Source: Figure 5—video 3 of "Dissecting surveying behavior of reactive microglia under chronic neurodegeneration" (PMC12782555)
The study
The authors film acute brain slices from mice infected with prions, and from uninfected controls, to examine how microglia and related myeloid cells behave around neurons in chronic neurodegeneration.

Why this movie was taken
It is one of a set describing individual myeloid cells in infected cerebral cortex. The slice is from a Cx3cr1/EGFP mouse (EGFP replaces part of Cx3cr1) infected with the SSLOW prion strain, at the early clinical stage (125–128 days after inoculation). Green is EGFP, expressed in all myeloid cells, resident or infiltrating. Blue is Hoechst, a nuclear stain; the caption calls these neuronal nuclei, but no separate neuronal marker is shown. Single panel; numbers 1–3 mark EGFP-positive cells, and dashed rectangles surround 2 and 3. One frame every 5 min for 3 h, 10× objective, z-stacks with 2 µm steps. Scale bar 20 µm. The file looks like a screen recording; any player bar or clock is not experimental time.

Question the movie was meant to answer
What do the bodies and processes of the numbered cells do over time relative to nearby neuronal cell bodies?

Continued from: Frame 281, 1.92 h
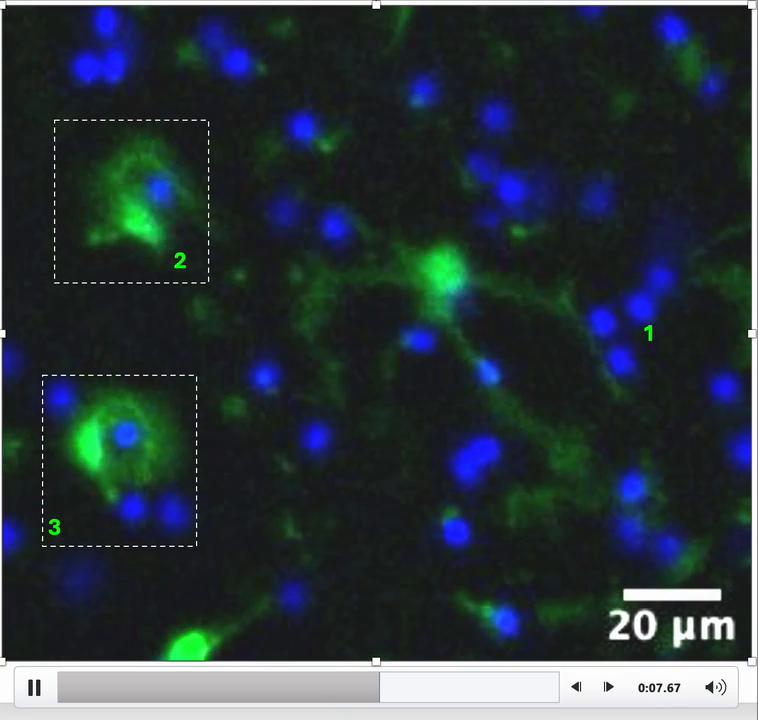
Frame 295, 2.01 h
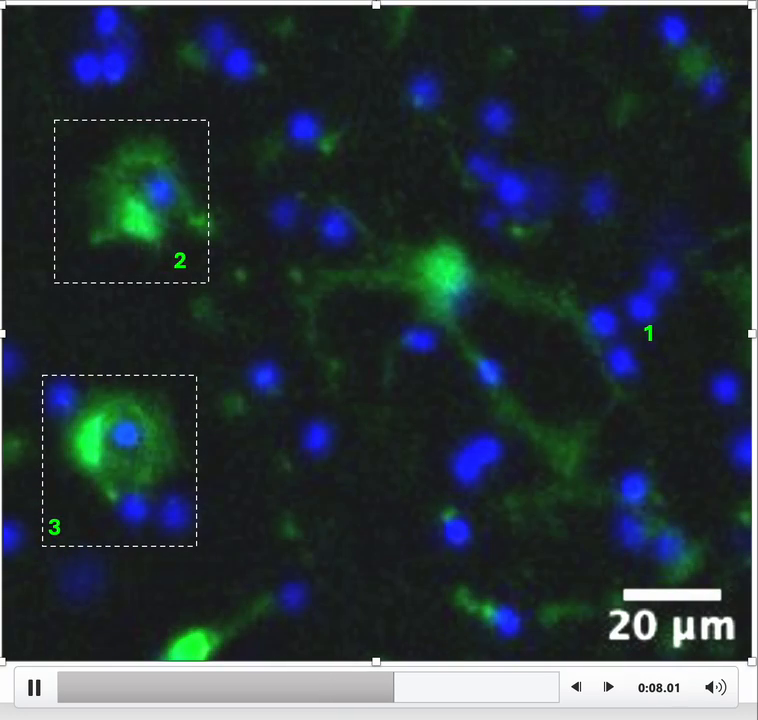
The three cells now divide into two modes: cells 2 and 3 hold the neighbour they have settled on, while cell 1 keeps revising its reach. In one image update, probably 5 min, cell 1's older arm, opposite the curved tail, collapses its broad end from about 8-9 µm wide to a slender process. The fan past the third nucleus loses its outer patch and condenses into a wedge, while the tail thickens near the body and fades at its tip. Actin disassembly and membrane retrieval probably drive these withdrawals, though fine sheets may also have shifted in depth. The body stays put.

Cell 3's half-moon flattens further against its neighbour without advancing, and its ring persists, fitting adhesion that has replaced migration. Cell 2's body becomes blockier beneath its nucleus and its cup remains. A bright EGFP spot appears just beyond the nucleus, apparently joined by a faint strand to the rim. It may be a new exploratory tip, or another cell's process, so holding one neighbour may not stop cell 2 from sampling elsewhere.

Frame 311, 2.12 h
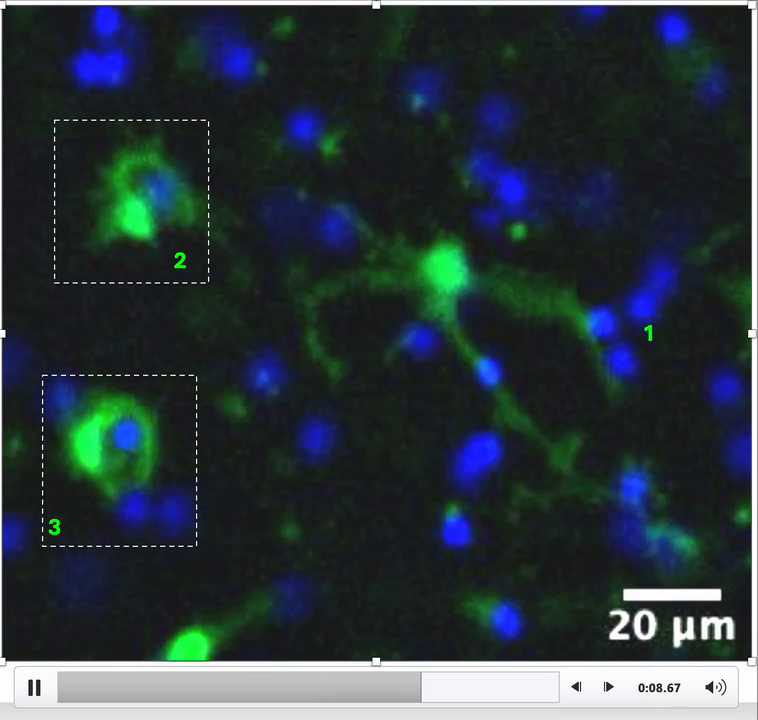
Cell 3 now looks more like a cup around its neighbour than a sheet lying over it. Its diffuse veil resolves into a sharp, curved EGFP wall about 18 µm across, closed by the half-moon body, with a darker gap around the nucleus. A neuronal soma could fill that gap, though closure above and below is still unseen. Most of this appears in the second of two image updates, when many nuclei blur together, so a shift in focal depth probably revealed the wall; fast growth is less likely.

Cell 2 likewise shows a hollow rim around its nucleus. The EGFP spot beyond it vanishes in the first update, before the shift, so it was brief sampling by cell 2 or another cell's process.

Cell 1's body stays put, but its curved tail has regained the neighbour the cell crawled off: in the first update, before the depth shift, the tail thickens at that nucleus and EGFP overlaps its edge again. Abandoning a cell body is therefore reversible. The far fan resolves into fine branches, and the opposite arm sharpens into a hook, so the withdrawals I reported last time were probably partly depth effects.

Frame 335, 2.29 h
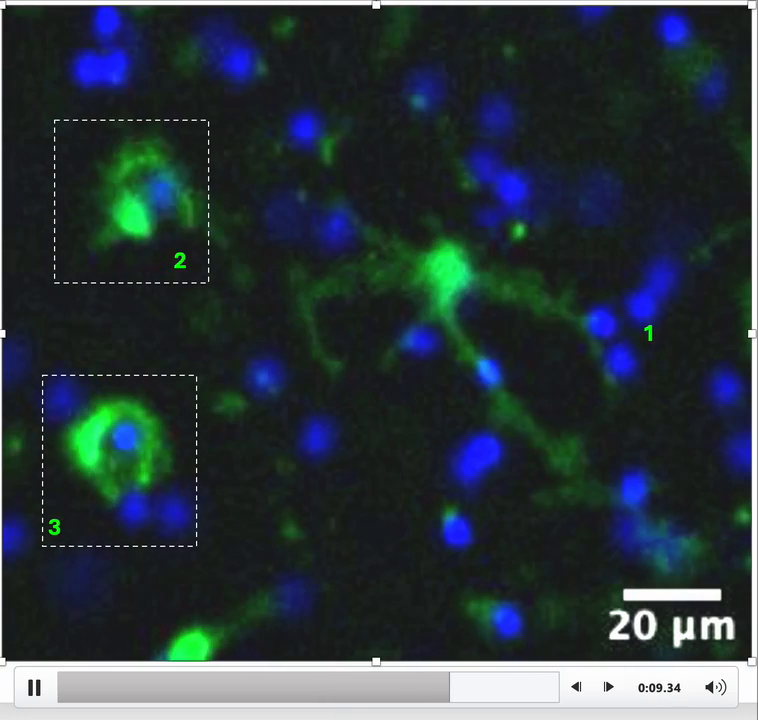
Cells 2 and 3 are remodelling their cups without letting go, so a sustained contact here means a held position with a restless edge. Over two image updates, probably 10 min, cell 3's smooth wall first broadens outward by about 3 µm on the side opposite its body, then becomes patchy with small EGFP-rich clumps. Its body hollows from a half-moon into a thick crescent that follows the nucleus's curve. Local actin ruffling, fed by cytoplasm from the body, probably explains this, though the focal depth may have shifted again, so the sharp wall I described may be only one level of a sloping sheet.

Cell 2's body compacts slightly while its rim divides into an arch and a separate short bar across the nucleus, fitting an incomplete cup with gaps.

Cell 1's body stays in place but spreads toward its long lower process. The arm reaching toward the flanked nuclei thins. Its curved tail covers more of the nucleus it had regained in the first update, then narrows and uncovers it in the second, so that renewed contact was a visit of probably 10–15 min.

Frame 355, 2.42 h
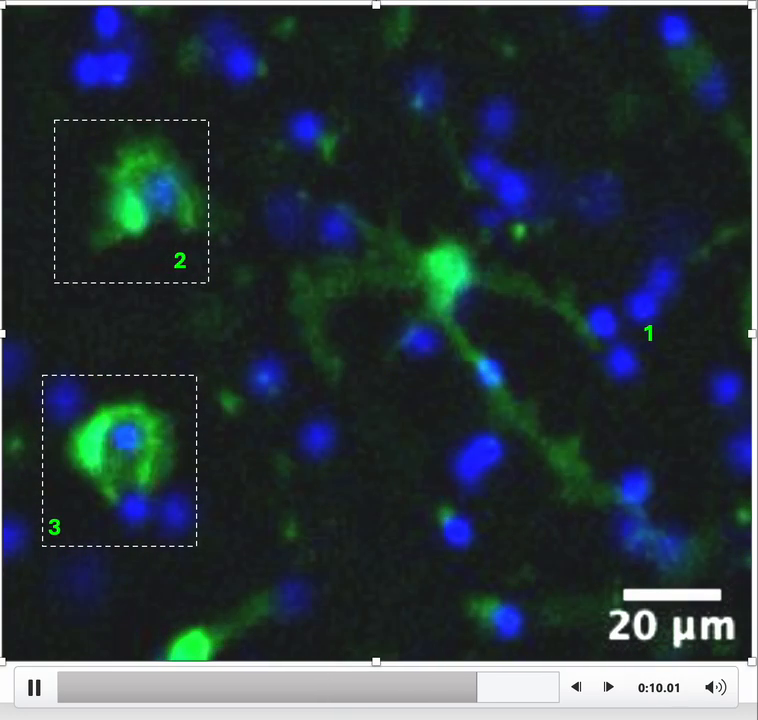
Cell 2 is rebuilding its grip while its neighbour stays put. Over two image updates, probably 10 min, its EGFP-rich body narrows and the separate bar across the nucleus becomes part of a thicker, nearly continuous arch. The contact is now horseshoe-shaped, open on one side, so the gap I described last time was temporary at this level. Cytoplasm and membrane probably flow from body to rim, although a small change in depth could also fill in the arch.

Cell 3 keeps its ring and crescent-shaped body in place while the wall's clumps even out, fitting sustained adhesion with local actin turnover.

Cell 1 again trades reach among its arms without moving its body. Its long lower process loses a side branch in the first update, staying in touch with the nucleus at its end. In the second, the arm reaching a pair of nuclei thins and the hooked arm on the other side broadens into a faint sheet.

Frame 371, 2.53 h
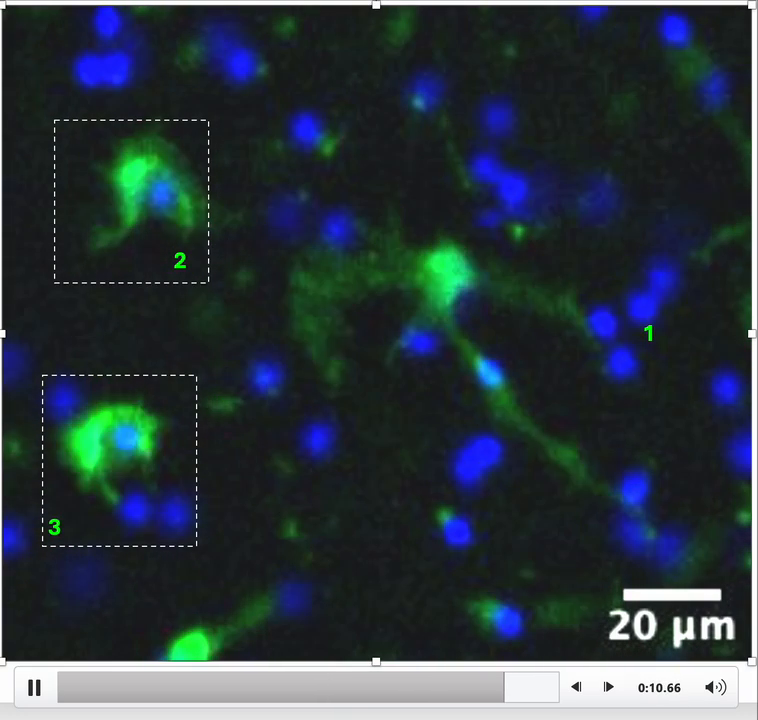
Cells 2 and 3 are reorganising their grip in ways that show a held neighbour need not stay equally covered. Over two image updates, probably 10 min, cell 3's ring opens. Its lower wall disappears first, baring the thin strand that still runs to its original neighbour, then the far wall draws in about 3 µm, leaving a thick, ragged arch. As the ring opens, EGFP over the nucleus itself rises by more than half, so the cell is gathering cytoplasm over the centre rather than simply letting go. Actin disassembly and membrane retrieval probably drive this partial unwrapping, though a change in depth could hide some wall.

Cell 2's EGFP-rich body first elongates along its neighbour, then slides round the nucleus to the top of the arch, about 8 µm in all, trailing a tapered tail. The far rim stays, so the cell appears to crawl over its neighbour's surface without letting go, probably by rear contraction along existing adhesion.

Cell 1's body stays put as its hooked arm widens into a sheet about 10 µm across. Its long lower process slims and EGFP fades at the nuclei beyond, fitting continued trading among arms.

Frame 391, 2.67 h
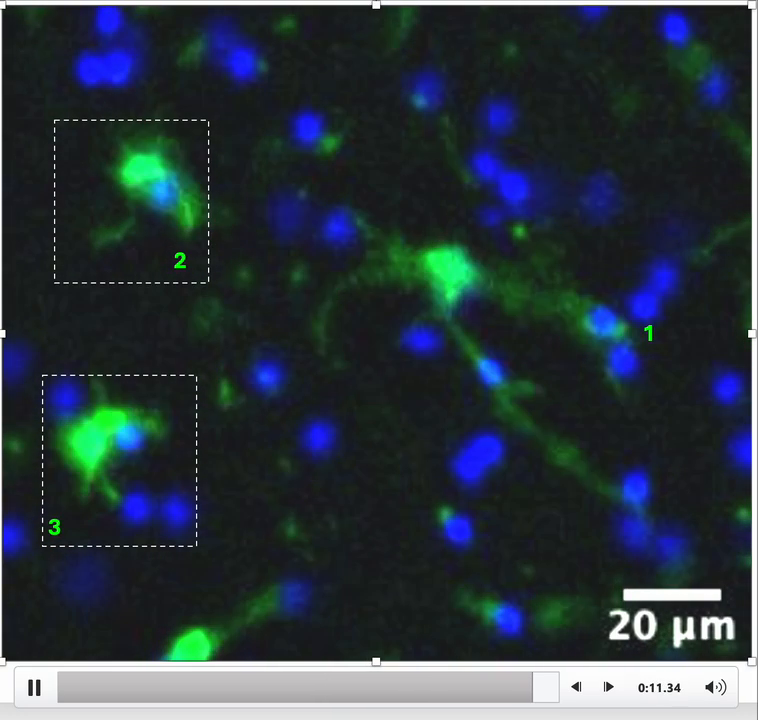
Cell 1 is trading one territory for another from a fixed body. Over two image updates, probably 10 min, its hooked sheet collapses from about 10 µm wide to a narrow arm and then a faint thread, while the opposite arm broadens and advances roughly 9 µm, spreading again over the nucleus its body crawled off early on, where EGFP roughly triples. Cell 1 thus revisits a former neighbour for a second time. Its long lower process also sprouts a side branch in the second update. Such opposite changes are hard to blame on a single depth shift and fit competition for shared actin and membrane, though that mechanism is inferred.

Cell 3 continues unwrapping: its far wall thins while EGFP over the nucleus reaches its strongest since the cup formed, then the wall largely disappears and cytoplasm gathers on the other side, leaving the nucleus at the body's edge. Its cup was therefore reversible, and the neighbour's nucleus remains in place.

Cell 2's body broadens into a cap that overlaps its nucleus more. One rim narrows to a band and the opposite side opens, the tail nearly losing its visible link, so the cup shrinks while contact persists.

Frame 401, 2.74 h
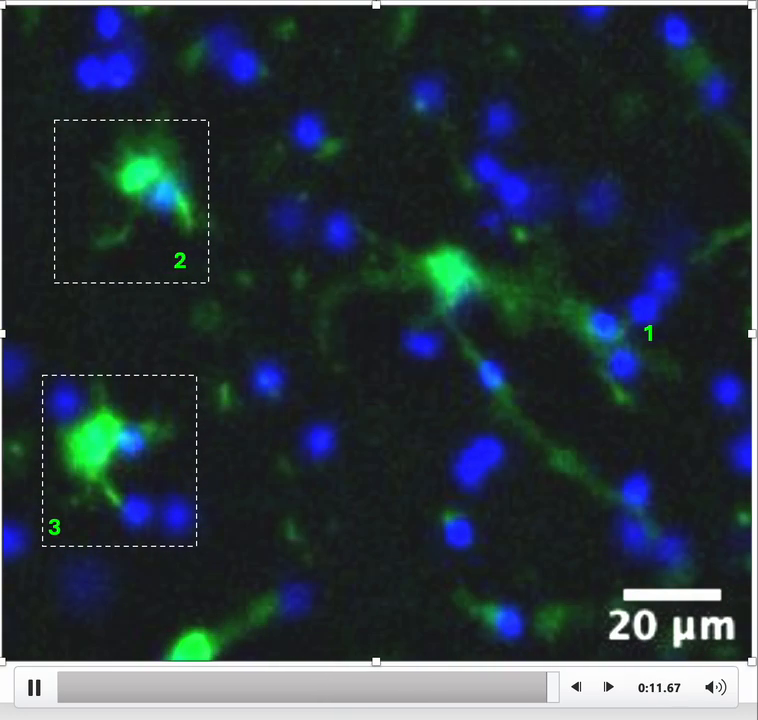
Cells 2 and 3 are rounding up against their neighbours without leaving them, giving up the spread cup but not the contact. In one image update, probably 5 min, cell 3 draws in the EGFP-rich ledge that arched over the nucleus and gathers into a compact mass that still overlaps the nucleus at its edge. A faint, spiky process passes the nucleus, and another still points to the original neighbour. Actomyosin contraction with local loss of adhesion probably drives this; cell 3 may be preparing to move again, as it did before, but its body has not relocated.

Cell 2's cap condenses into an oval body partly overlapping its nucleus, with a ragged veil on its outer side and a slimmer band along the nucleus's flank.

Cell 1 continues shifting reach: the base of its hooked side thins, the arm at the nuclei it once left sends a brighter tip a few micrometres past them, and its long process loses the side branch that had just sprouted. That branch was a probe lasting only minutes, while the main process keeps its contact.

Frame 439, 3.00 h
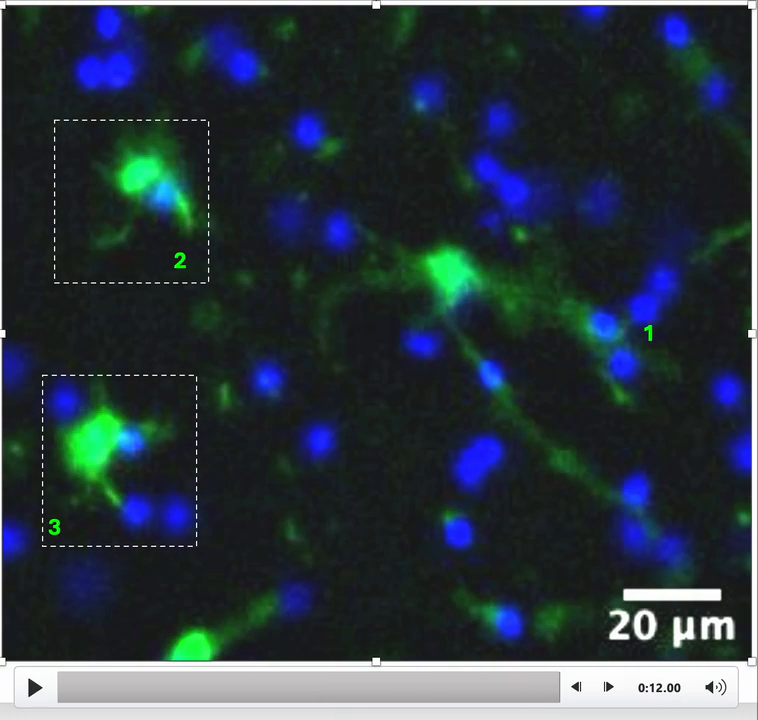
The myeloid cells show no further change: cell 1's arms, cell 2's oval body and veil, and cell 3's compact mass all match the last note. The recording has reached its end and holds its final image, so this stillness says nothing about the cells coming to rest, and whether cell 3 was about to move again stays unanswered.

What the movie does show is that both making and leaving a contact are reversible. Cell 1 crawled off one nucleus, became a hub trading arms among several, and twice reached back to the one it had left; cell 2 moved onto a neighbour and stayed, though its cup kept changing; cell 3 left one neighbour but kept a thin strand to it, cupped another, then opened that cup. The contacted nuclei moved only with the surrounding tissue and showed no visible fragmentation or uptake, which fits surveying or partial wrapping better than completed engulfment. Neuronal identity, closure in depth and any nibbling of membrane remain untested here.

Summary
Reactive myeloid cells in this prion-infected cortex combine crawling, spreading and local exploration. Thin lamellae usually reach neighbouring cells first, and the EGFP-rich body follows, often in a jump. Actin protrusion and actomyosin contraction probably drive this, though neither was labelled. The file holds 36 images, so real time runs from 0 to 175 min, between the labels 0.32 h and 2.74 h; minutes below count 5 min per image.

Cell 1 stretched into a stalk and fan by 0.85 h (35 min), left its original neighbour by 1.03 h (50 min) and had moved its body about 34 µm by 1.16 h (60 min). It then stayed put while its arms retracted, branched and advanced among several nuclei, two of these visits returning to the neighbour it had left (2.12 and 2.67 h). Cell 2 sent out a veil by 0.68 h (25 min), brought its body against the neighbour by 1.16 h and formed a changing cup. By 2.53 h (160 min) its body had slid around the nucleus, and the cup then shrank. Cell 3 stayed in place until about 1.67 h (95 min), crossed to another neighbour by 1.78 h (105 min), formed a ring, then opened it by 2.53 h, keeping a thin strand to its first neighbour. The contacted nuclei shifted by up to 5 µm, but together with nearby uncontacted nuclei, so they were not dragged by the cells.

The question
The movie answers this partly. It clearly shows that bodies and processes both move, and that contacts range from visits of about 10–15 min to about two hours. Cell 1 abandons one neighbour, samples several and reaches back to the first (0.85, 1.16, 1.67, 2.12 and 2.67 h). Cell 2 moves onto one neighbour and remains there while its coverage changes (0.68, 1.67, 2.29 and 3.00 h). Cell 3 switches neighbours, surrounds the second in the image, then opens the ring, gathering its body over and beside the nucleus (1.67, 1.78, 2.29 and 3.00 h). No completed engulfment is visible. This fits fixed prion-infected tissue, where most enveloped neurons are only partly encircled (PMC11601909). Hoechst cannot establish neuronal identity, and focal shifts at 1.16 and 2.12 h leave closure in depth unresolved. In the study's uninfected movie, microglia are ramified, and the bodies that could be tracked moved no more than about 3 µm in 3 h, so this crawling is not what healthy slices show; still, one movie of each cannot isolate the effect of prion disease, and aged uninfected microglia can also become mobile (PMC13365027).

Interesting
1. Cells keep or regain access to neighbours they have left: cell 1's rear tail regrows to the nucleus its body had cleared, covering it at 2.12 h and again at 2.67 h, and cell 3 keeps a strand to its first neighbour. A lasting cue on that neighbour, or adhesion left behind, could guide the return. The return is fairly certain, the reason is not. Counting revisits against chance across many cells, with neuronal labels, would test it.

2. Cell 1's arms change in opposite directions while its body stays still: by 2.67 h the hooked arm collapses as the opposite arm advances. Arms may compete for actin and membrane, or respond to separate local cues. The opposite changes are fairly certain, the mechanism is not. Actin and membrane-tension reporters with local nucleotide release could separate these. Prion-infected mice lacking P2Y12 keep mobile microglia (PMC13365027), so P2Y12 is unlikely to be the only cue, and P2Y6 would be worth testing as well.

3. An unnumbered cell near the lower edge extends a process from about 1.16 h that meets a nucleus by about 1.6 h and stays there to the end, some 85 min, growing thicker. Some cells may hold long, process-only contacts. Confidence is low to moderate, since its body is cut by the image edge and contact in depth is unproven. Longer imaging with neuronal labels would test it.

4. Cell 3's veil resolves into a wall about 18 µm across, separated from the nucleus by a darker gap (2.12–2.29 h). As the ring opens, EGFP over the nucleus rises before it falls (2.53–2.67 h). The wall may trace a neuronal soma that the cell later contracts across. Confidence is moderate; membrane-labelled neurons and full z-reconstruction would test this.

